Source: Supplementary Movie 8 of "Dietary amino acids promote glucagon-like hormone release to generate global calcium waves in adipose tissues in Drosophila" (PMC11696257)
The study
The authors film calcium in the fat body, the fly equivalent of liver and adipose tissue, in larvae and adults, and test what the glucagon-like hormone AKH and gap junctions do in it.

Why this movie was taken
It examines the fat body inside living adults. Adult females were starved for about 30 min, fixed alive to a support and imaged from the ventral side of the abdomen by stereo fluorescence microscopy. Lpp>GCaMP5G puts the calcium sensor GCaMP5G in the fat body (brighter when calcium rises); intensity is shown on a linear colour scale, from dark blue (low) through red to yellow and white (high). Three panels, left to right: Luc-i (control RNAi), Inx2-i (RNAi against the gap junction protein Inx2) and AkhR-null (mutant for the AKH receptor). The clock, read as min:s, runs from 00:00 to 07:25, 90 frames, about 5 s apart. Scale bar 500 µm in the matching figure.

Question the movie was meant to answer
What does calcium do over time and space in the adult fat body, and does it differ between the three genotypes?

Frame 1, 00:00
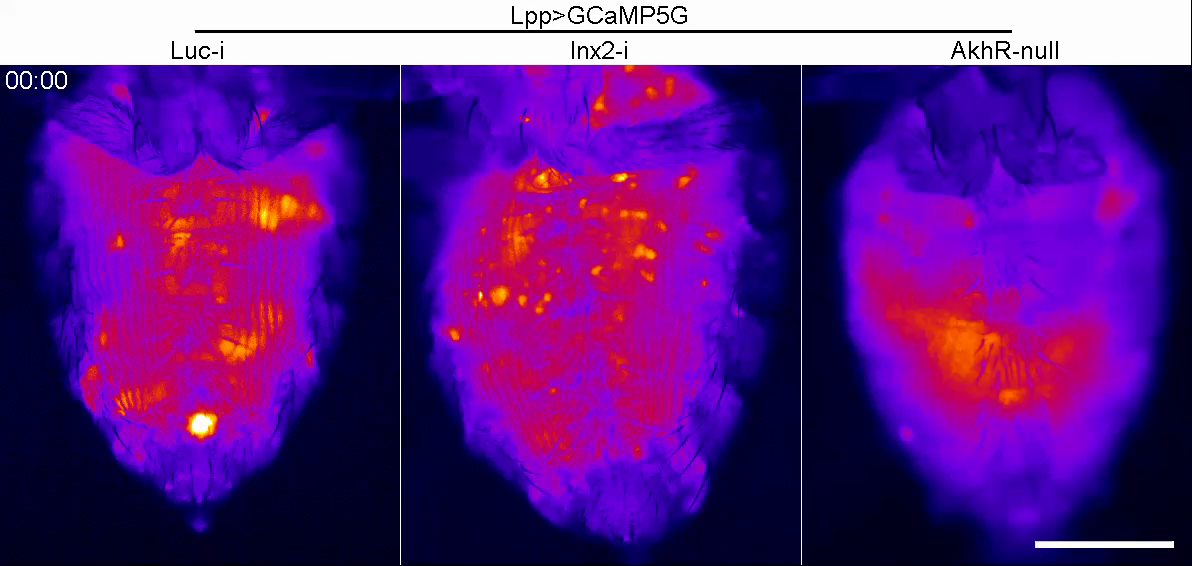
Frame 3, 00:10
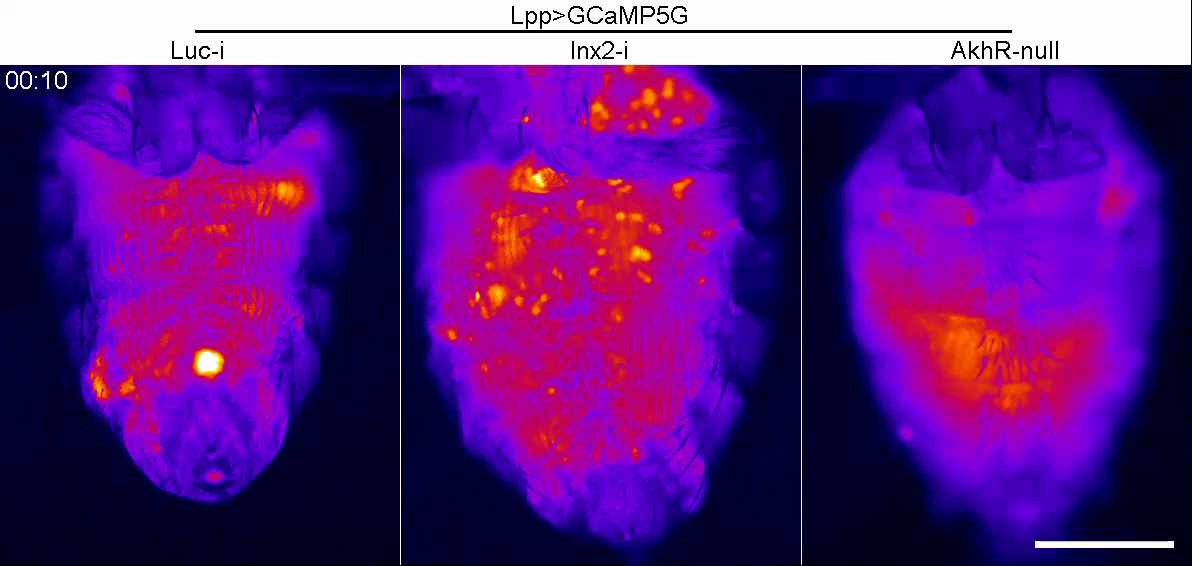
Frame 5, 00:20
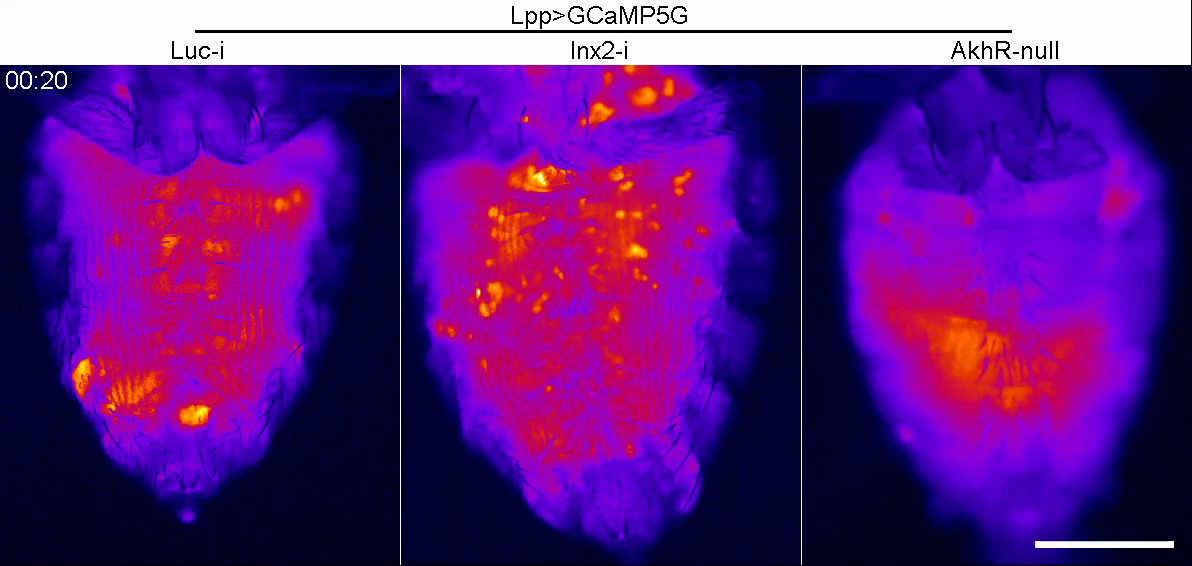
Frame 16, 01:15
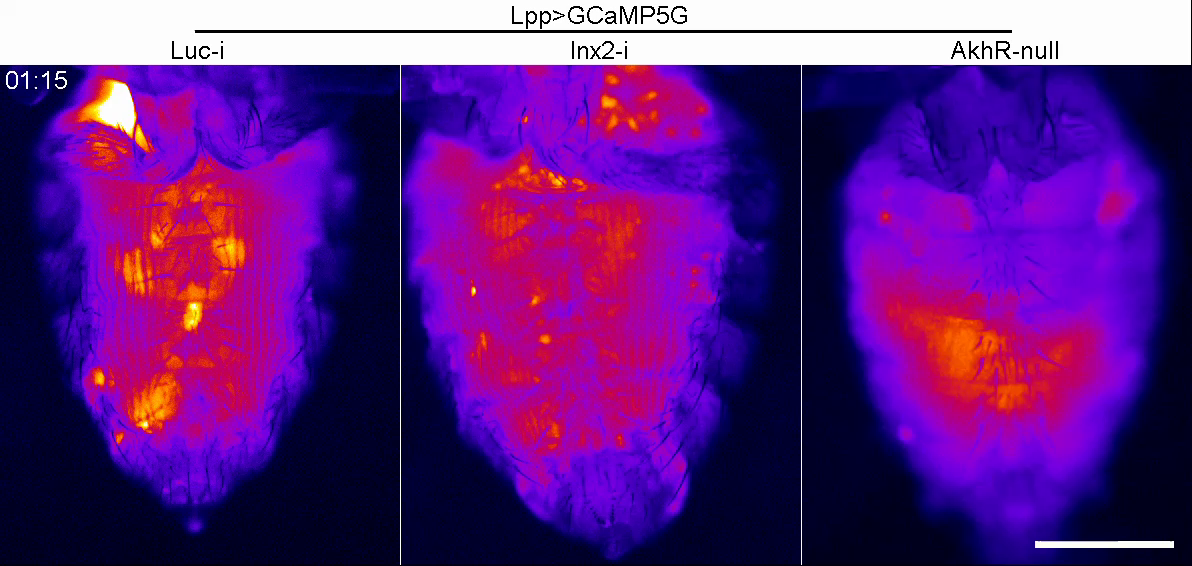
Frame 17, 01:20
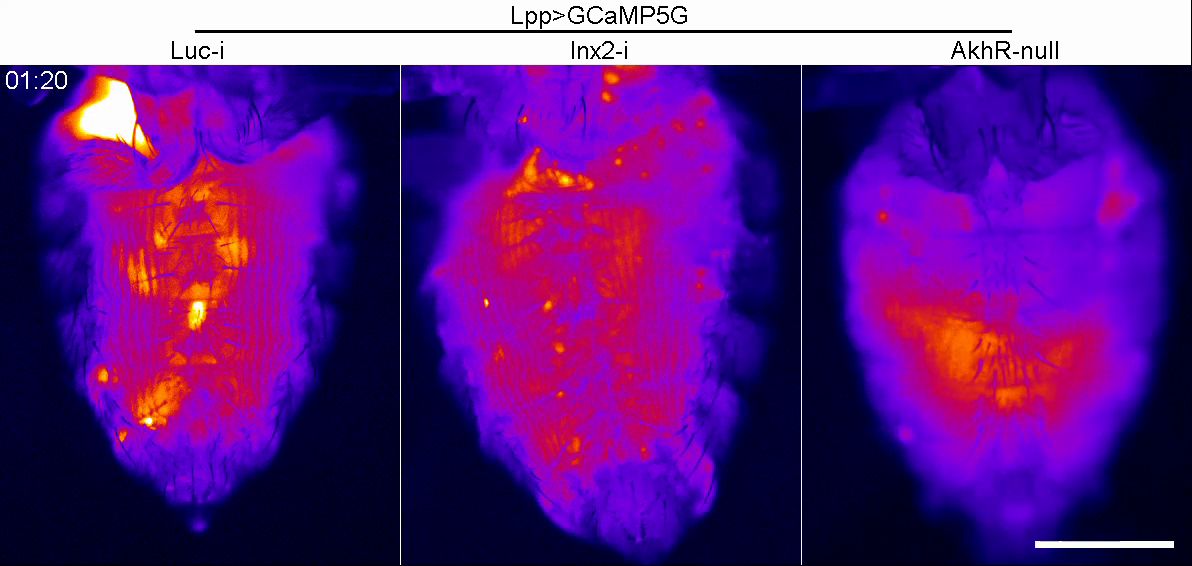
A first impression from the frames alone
Many separated sites are active together at the start, then quiet, then come on as a group again near the end. Frames: tens of cell-sized sites are high at 00:00-00:35, far fewer from 01:15 to about 06:30, then new sites appear near the midline and on both flanks between 06:35 and 07:10, several far from the moving leg. Established: gap-junction loss should desynchronise local relay. Inference: clustering in time among poorly coupled cells points to a common circulating drive, such as an AKH pulse, or handling stress at the start. Reduced coupling may therefore expose the hormone's own time course, which local waves mask in the control. Body bending at 07:15 and later exposure limit the second episode.

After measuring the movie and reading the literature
Fat cells bright together, then mostly quiet
In one living adult fly with poorly coupled fat cells, about 30 of 143 detected sites showed raised calcium together as filming began, most then went quiet for minutes, and a smaller, less certain group came on at the end; the cause was not tested.

The authors propose that in adult flies the hormone AKH is roughly uniform, so fat cells fire at random and spread calcium through gap junctions. Poorly coupled cells should then fire independently. This movie was tested for that, but the tests that would identify a cause cannot be run: no other film of a living Inx2-RNAi adult, no AKH measurement and no rested fly is available.

What is seen, in one fly: 24-30 of 143 aligned sites are active together in the first 35 s, 0-10 in the middle, and 14-25 at the end. Activity is more concentrated in time than independent firing allows (variance 52 against a limit of 14; p=0.0002), and remains so without the opening bout (p=0.0014); the middle alone looks independent (p=0.30). Different alignments agree. Most listed late cells brighten over several frames while background and sharpness are steady, so they are real calcium rises.

The second group is weaker. In unaligned frames it stands out only at the lowest threshold; at higher ones a middle peak is nearly as large. It misses one of four quadrants, and its window was chosen by eye. Merging neighbouring sites leaves the overall clustering above the 97.5% limit but not above every shuffle. The same cells did not detectably repeat.

Comparisons give mixed support. Larval Inx2-RNAi fat, with known pulses, is strongly clustered, so the test works. Cultured adult Inx2-RNAi fat is only just inside its null, and the control fly is just outside its own. The proposal that coupling hides a shared rhythm is therefore not supported.

The cause is open. A changing AKH level is compatible with the receptor requirement (Fig 3K) and short larval half-life. Injury from mounting could produce the opening bout, and the test cannot separate a pulse from run-down. Struggling overlaps the late rise, although similar movement earlier did nothing comparable and some cells began first. 'Grouped in time' is justified; 'synchronous', 'periodic' and 'AKH pulse' are not.

Fig 3J-K, the panels for this experiment, give no time course; the Inx2 strip seems by eye to lie between the two bouts. The nearest known result is the same paper's larval waves. What remains new is one adult's time course, not found elsewhere. Repeating it in several rested flies with AKH cells recorded or silenced would decide it.

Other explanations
1. Handling or injury before filming (legs cut, wings stuck down): about 0.3 for the opening bout. For: high at the start, then decay. Against: does not predict a later rise; the control has no start transient (26-29 sites early, about 40 later), though it is another fly.
2. Struggling, by mechanics or activity-linked release, for the second bout: about 0.25. For: 13-16 px motion per step in frames 82-85 and 15-16 px in 88-89. Against: 12-16 px steps in frames 62-66 (except 4.7 px at 65) and 19 px at 17 gave no comparable rise; some late sites start at frames 79-81.
3. Tilt, focus or exposure as the full cause: about 0.1; texture does rise from 2.35 early to 3.1 at the end, so some late faint spots may be favoured.
4. Residual coupling or local relay: about 0.15; a reviewer raised incomplete knockdown, there is left-flank clumping early, and merging neighbours weakens the clustering.
5. Chance or slow non-stationarity in a short record: about 0.2, chiefly for the second bout.
These overlap and do not sum to one.

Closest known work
Nearest, opened: PMC11696257 (source). Same: Inx2-i fat with activity grouped in time, attributed to circulating AKH, in larvae. Different: whole-tissue head-to-tail waves there; for adults it argues for uniform AKH. Left as new: only the time course of this one adult Inx2-i fly, with about 30 of 143 sites grouped at the start and a weaker late group. PMC11213180 (preprint, opened at passages): same adult claim, no such time course found. PMC8601605 (opened at passages): wing disc, reduced gap junctions move activity from synchronous to asynchronous; different tissue. Abstract or opening only: PMC6180170 (hormone-evoked liver waves), PMC8733639, PMC9030464. Five searches found no report of this pattern.

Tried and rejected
Slower optical flow returned no output, replaced. Focus, background, motion, registration reference and duplicate sites were checked; none explains the opening bout, but merging duplicates weakens significance. Same cells in both bouts: 24% of 37 late sites lie within 8 px of an early one, null 17% (3-32%), so no detectable repeat; a biased site-list count gave 4 against 16.7 expected. Spatial order: early peaks rho 0.15, p=0.27; late onsets 0.32, p=0.10; early offsets later posteriorly, 0.40, p=0.002. No travelling front is claimed: one of three tests, from an event finder that mis-assigned events at the file ends. AkhR-null gave 0-3 active sites per frame, 8 sites in all, but is too blurred to be a fair negative. Thorax/limb spots fall from 5-12 to mostly 0-4 without a clear late rise, in a patch that moves in and out of view.

